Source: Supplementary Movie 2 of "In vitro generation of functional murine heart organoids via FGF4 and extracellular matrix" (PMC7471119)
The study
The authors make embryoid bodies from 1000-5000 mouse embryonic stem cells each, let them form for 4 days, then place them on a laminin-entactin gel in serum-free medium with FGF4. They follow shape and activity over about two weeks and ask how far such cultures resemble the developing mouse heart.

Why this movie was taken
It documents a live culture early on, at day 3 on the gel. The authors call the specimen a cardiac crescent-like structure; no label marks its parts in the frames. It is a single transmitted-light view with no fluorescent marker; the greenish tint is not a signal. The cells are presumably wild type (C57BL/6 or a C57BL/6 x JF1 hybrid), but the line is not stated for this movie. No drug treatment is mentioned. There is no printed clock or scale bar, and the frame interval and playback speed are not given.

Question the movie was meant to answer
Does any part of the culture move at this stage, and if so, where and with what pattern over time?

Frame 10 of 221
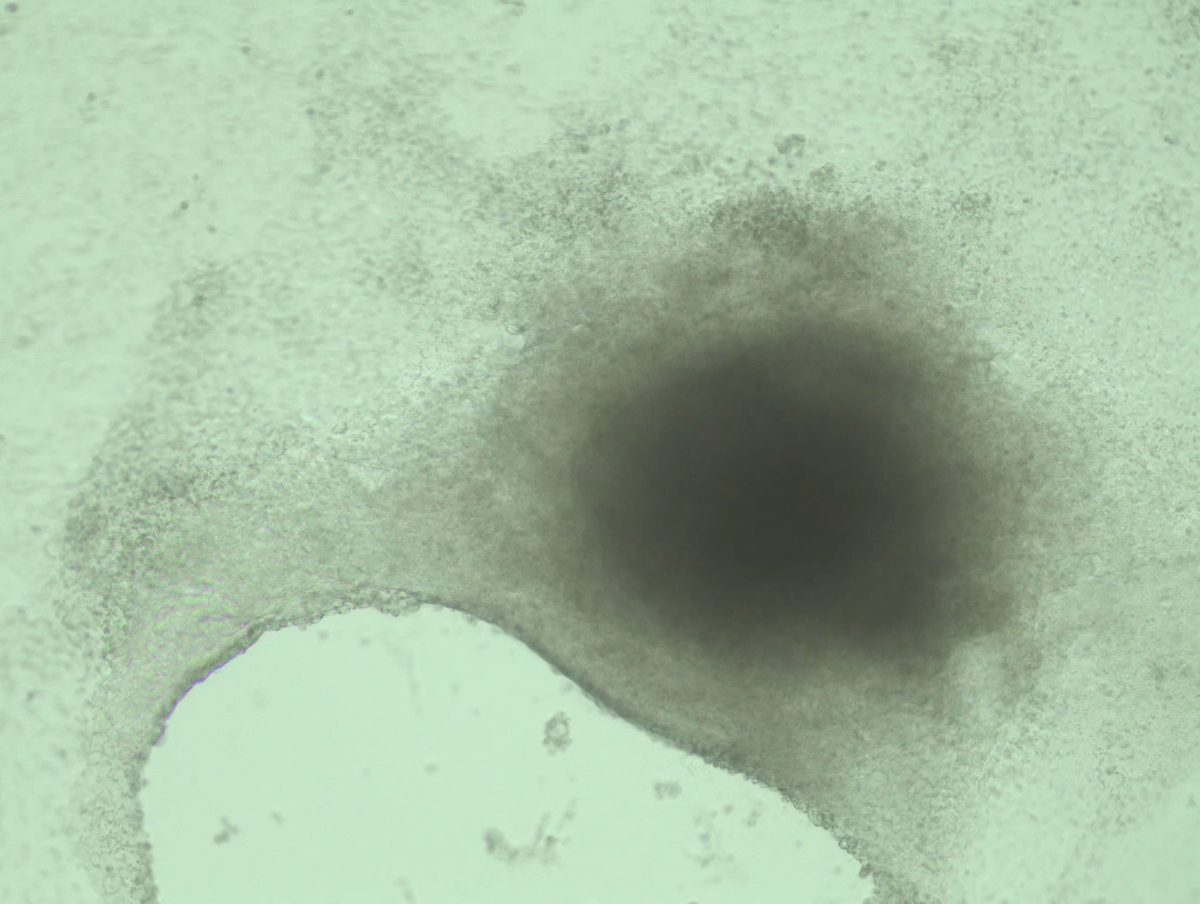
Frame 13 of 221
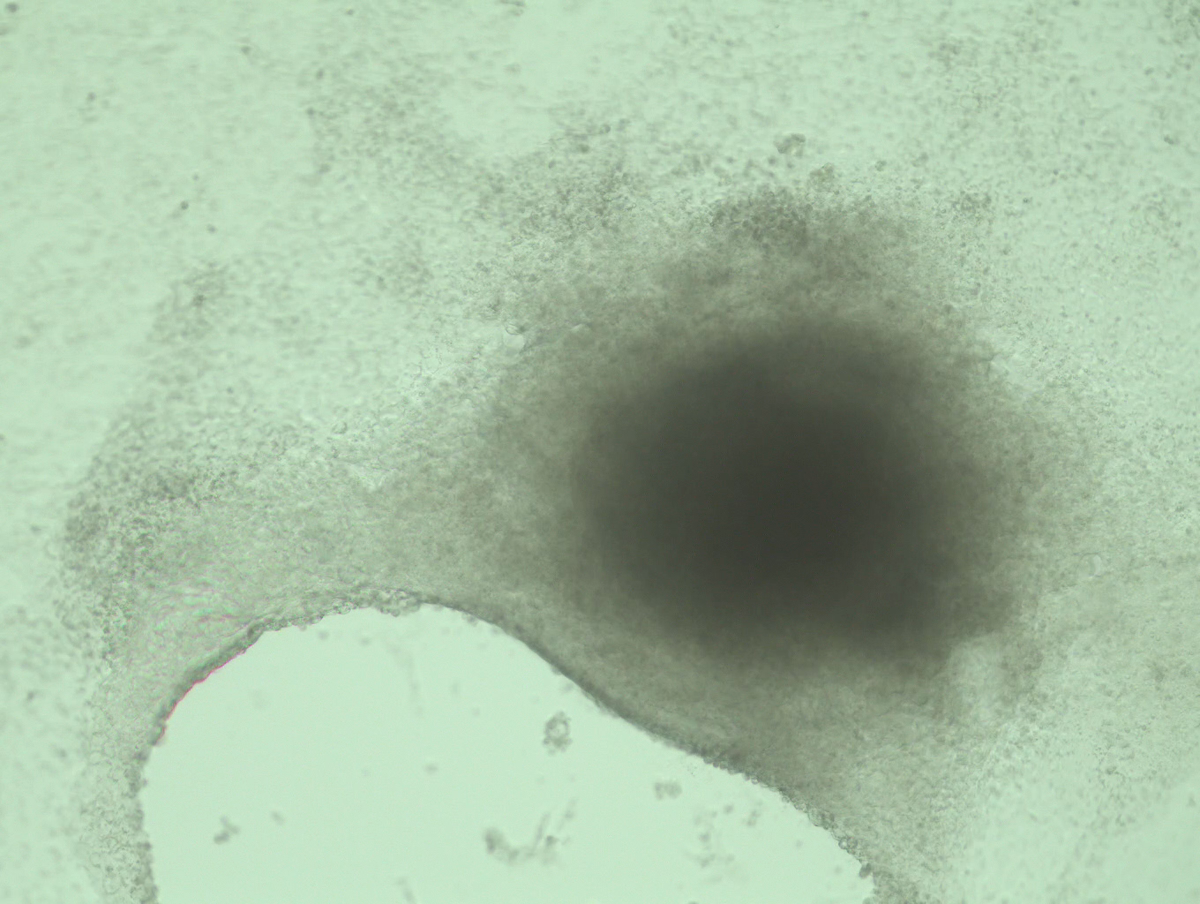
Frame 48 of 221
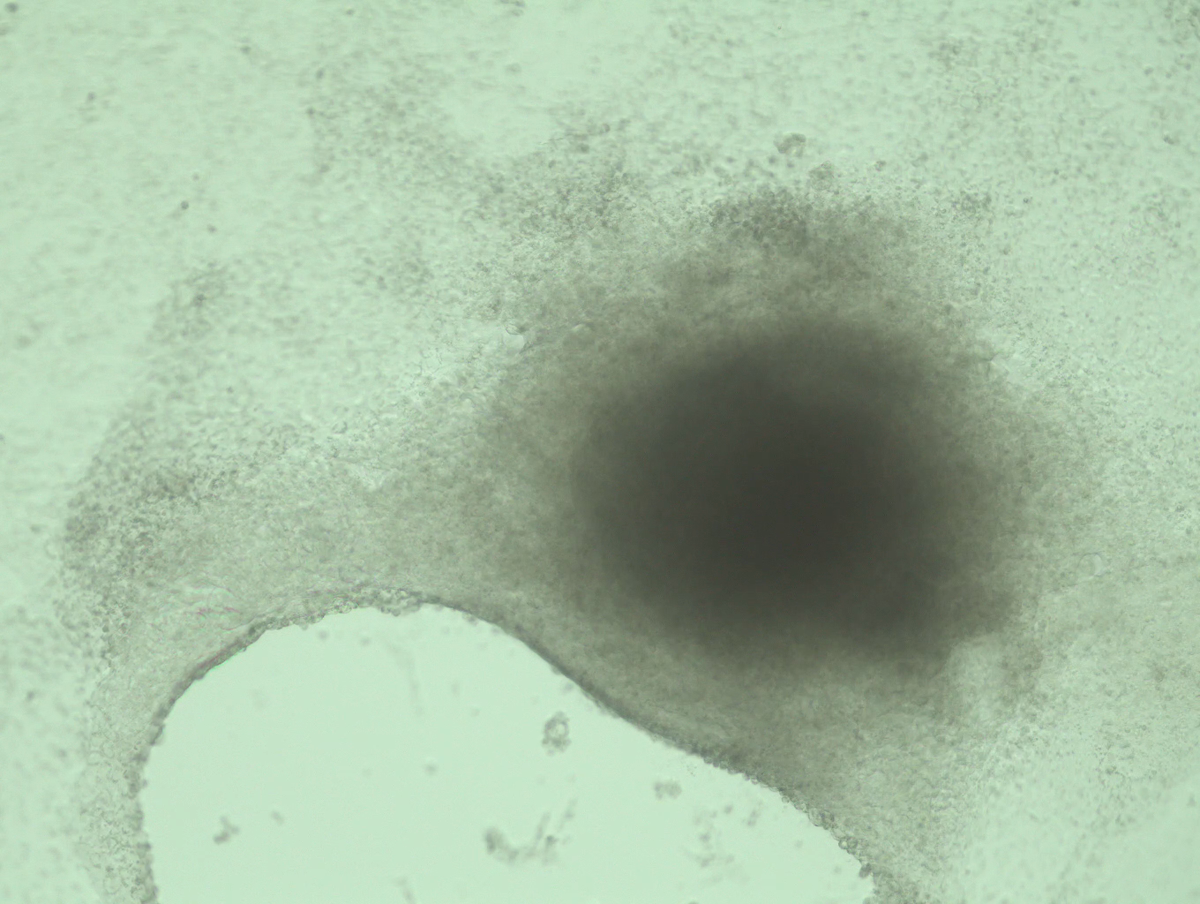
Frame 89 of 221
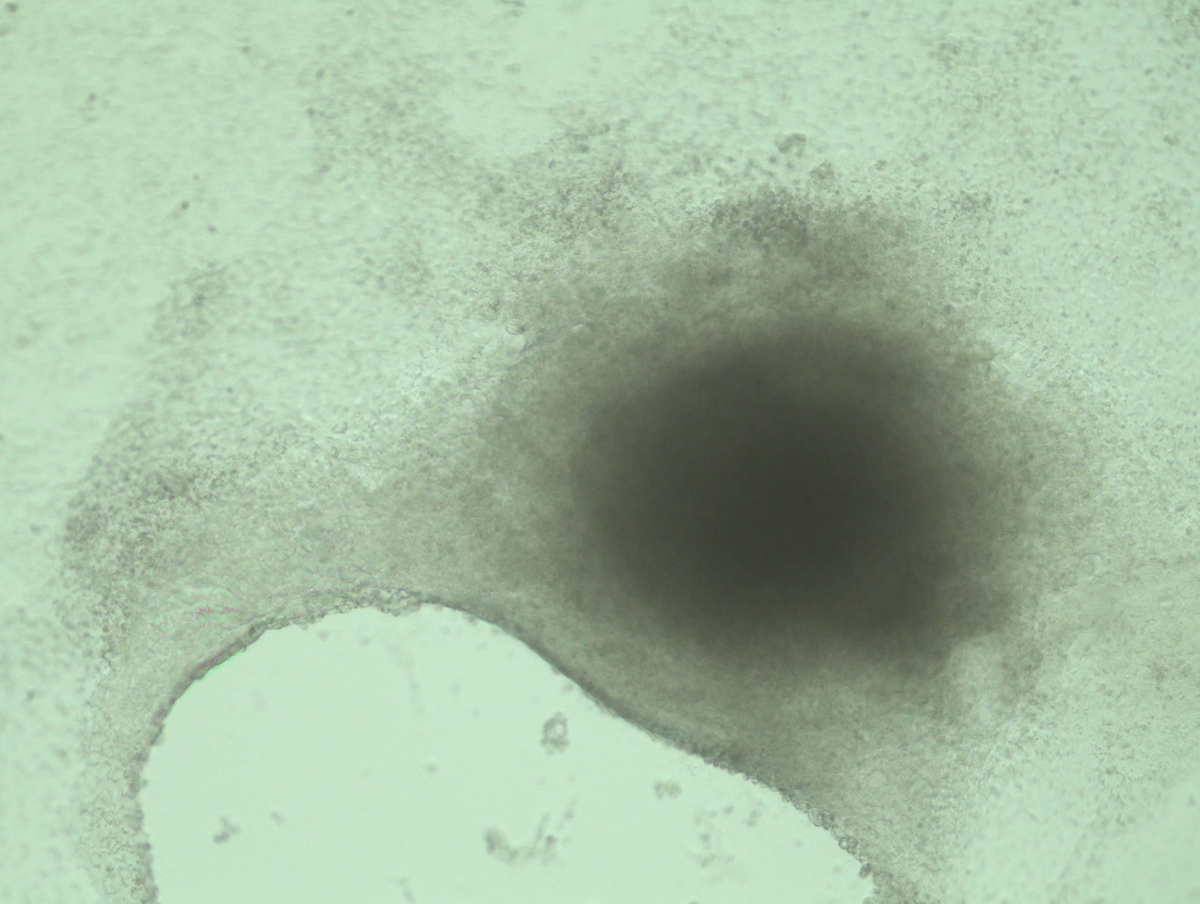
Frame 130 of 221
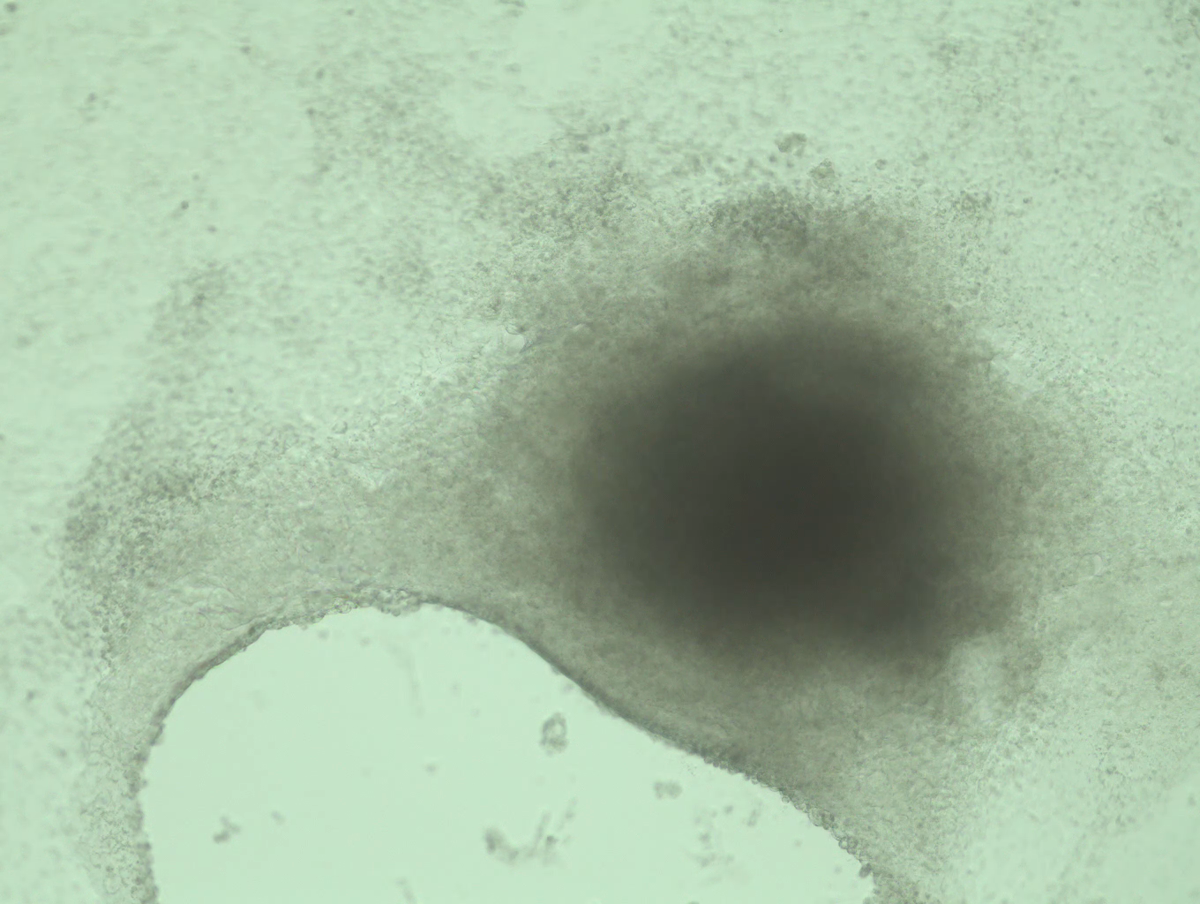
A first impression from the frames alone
A discrete patch at the free edge of the thin outgrowth, well away from the core, repeatedly shortens and recoils at day 3. Seen: the margin steps about 2-3 pixels into the gap and returns to the same resting line. It is contracted at frames 9-14, 51-56, 63-68, 93-98, 105-110, 147-152, 189-194 and 201-206. The adjoining sheet converges on it, while the core, the margin beside the core and the debris stay nearly still. Known: early cardiac progenitors begin to beat as discrete foci in the mouse crescent. Inference: a coupled group of early cardiomyocytes has differentiated in the spread sheet about seven days after differentiation began. The thin, free-edged tissue may favour this fate, or may only make shortening easier to see than in the thick core. No marker identifies the cells.

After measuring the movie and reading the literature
Steady local beat at outgrowth edge, strobed into bursts
One patch at the free edge of a day-3 mouse stem-cell outgrowth really contracts, but its apparent bursts and pauses are best explained as a sampling effect: the red, green and blue planes update at staggered times and together fit one nearly steady beat about every 4.2 movie frames.

What cannot be tested comes first: this movie has no marker, calcium signal, drug or clock, so cell identity and true rate are open. Everything about rhythm rests on one patch in one specimen.

The patch is real. The gap margin far from the core moves two to three pixels into the gap and returns to its resting line. The sheet converges on one spot, and displacement fades toward the core; core rim, nearby margin and distant sheet move about 0.07 pixel or less. A whole-field search finds essentially this patch and its neighbouring sheet. Hidden beating in the opaque core is not excluded.

The time pattern needs correcting. The listed contractions come from the green plane. The three colour planes refresh one after another, two frames apart; red and blue catch contractions while green shows rest. In order, they fold onto one narrow pulse every 4.18 frames, and two planes predict the third with correlations of 0.85 to 0.96. In 5 of 5 apparent bursts every contracted sample falls in one alternate slot, and the slot flips across 4 of 4 pauses, as a steady beat seen through a strobe must do. Keeping the bursts but jittering the gaps matched this in 4 of 999 trials.

Against this, a period taken from the first half predicted the second half poorly. Window estimates differ by about one per cent (4.171 to 4.206), so the beat is nearly steady rather than constant, and five envelopes cannot fully exclude true pauses. Faster aliases remain possible.

Early cardiomyocytes are the natural, inferred explanation. The paper already reports beating in 57.6% of cultures by day 3 and cites this movie; other day-3 crescents carry Tbx5 and Nkx2-5. I found no statement of this focus's position or rhythm in the passages and files searched.

In the only other crescent-stage specimen, Movie 3, colour fringes show margin motion from about day 3, beside the core as well as away from it. The free edge recurs in 2 of 2; distance from the core does not. Its snapshots cannot test rhythm. Whether an edge promotes cardiac fate or merely shows motion better is untested.

Discrete early foci are known in the mouse crescent (PMC5059139) and in plated embryoid bodies (PMC5347996). The biology is ordinary. What remains is a caution: colour-sequential movies of beating tissue can create false pauses, yet hold the finer timing needed to remove them.

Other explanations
(1) True bursts with pauses: about 7%. For: only five envelopes, and first-half period fails forward. Against: slot switching 4 of 4 and gap-jitter test 4 of 999; bursts locked to an underlying clock with exactly these gaps cannot be ruled out.
(2) Fluid flutter, stage drift or focus change: under 2%. Against: convergence on one spot, distant tissue under 0.1 px, narrow pulse 0.22 cycle.
(3) Codec or colour artefact as the source of motion: under 1%; all three planes show it, static edges do not. The plane timing does explain the listed intervals.
(4) Smooth-muscle or non-muscle contraction: about 4%; usually slower and less regular (established knowledge), but no marker excludes it.
(5) Hidden focus in the core pulling the sheet: under 3%; displacement falls toward the core.
(6) A faster true rhythm aliased to 4.184 frames: about 10%, compatible with the main reading and not distinguishable without a frame interval.

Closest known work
PMC7471119 (source, opened): the nearest; reports day-3 beating of these structures with this movie. Left over: position of the one focus and the sampling correction.
PMC5059139 (opened, passages): first beats in the mouse crescent are discrete lateral foci, about 30 then 60 beats/min. Same: discrete early focus. Differs: embryo, markers, calcium, known clock.
PMC5347996 (opened, passages): beating foci in plated mouse embryoid body layers, about 2 Hz. Same: focal beating in a spread layer. Differs: protocol and days 10-16.
PMC7720908 (opened, passages): colour-modulated light and an RGB camera to limit aliasing of a beating zebrafish heart. Same: colour channels carry time, strobed heart motion can mislead. Differs: designed illumination; here incidental.
PMC4503387 (search abstract only, not opened): perimeter patterning in confined human cardiac microchambers; a lead only.

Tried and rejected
Whole-series variation maps were unusable because of the final-frame jump and compression refreshes. A faint cluster at the right edge was tested as a second focus: lock-in R2 0.046 equals background, rejected. Core motion: none above control, inconclusive because of opacity. First registration script failed on a software option. Treating 6-frame holds as the time step was rejected once planes were seen to update separately. Strictly constant period was weakened: windows give 4.171-4.206. True bursts were tested by gap jitter and disfavoured. No beats per minute claimed.

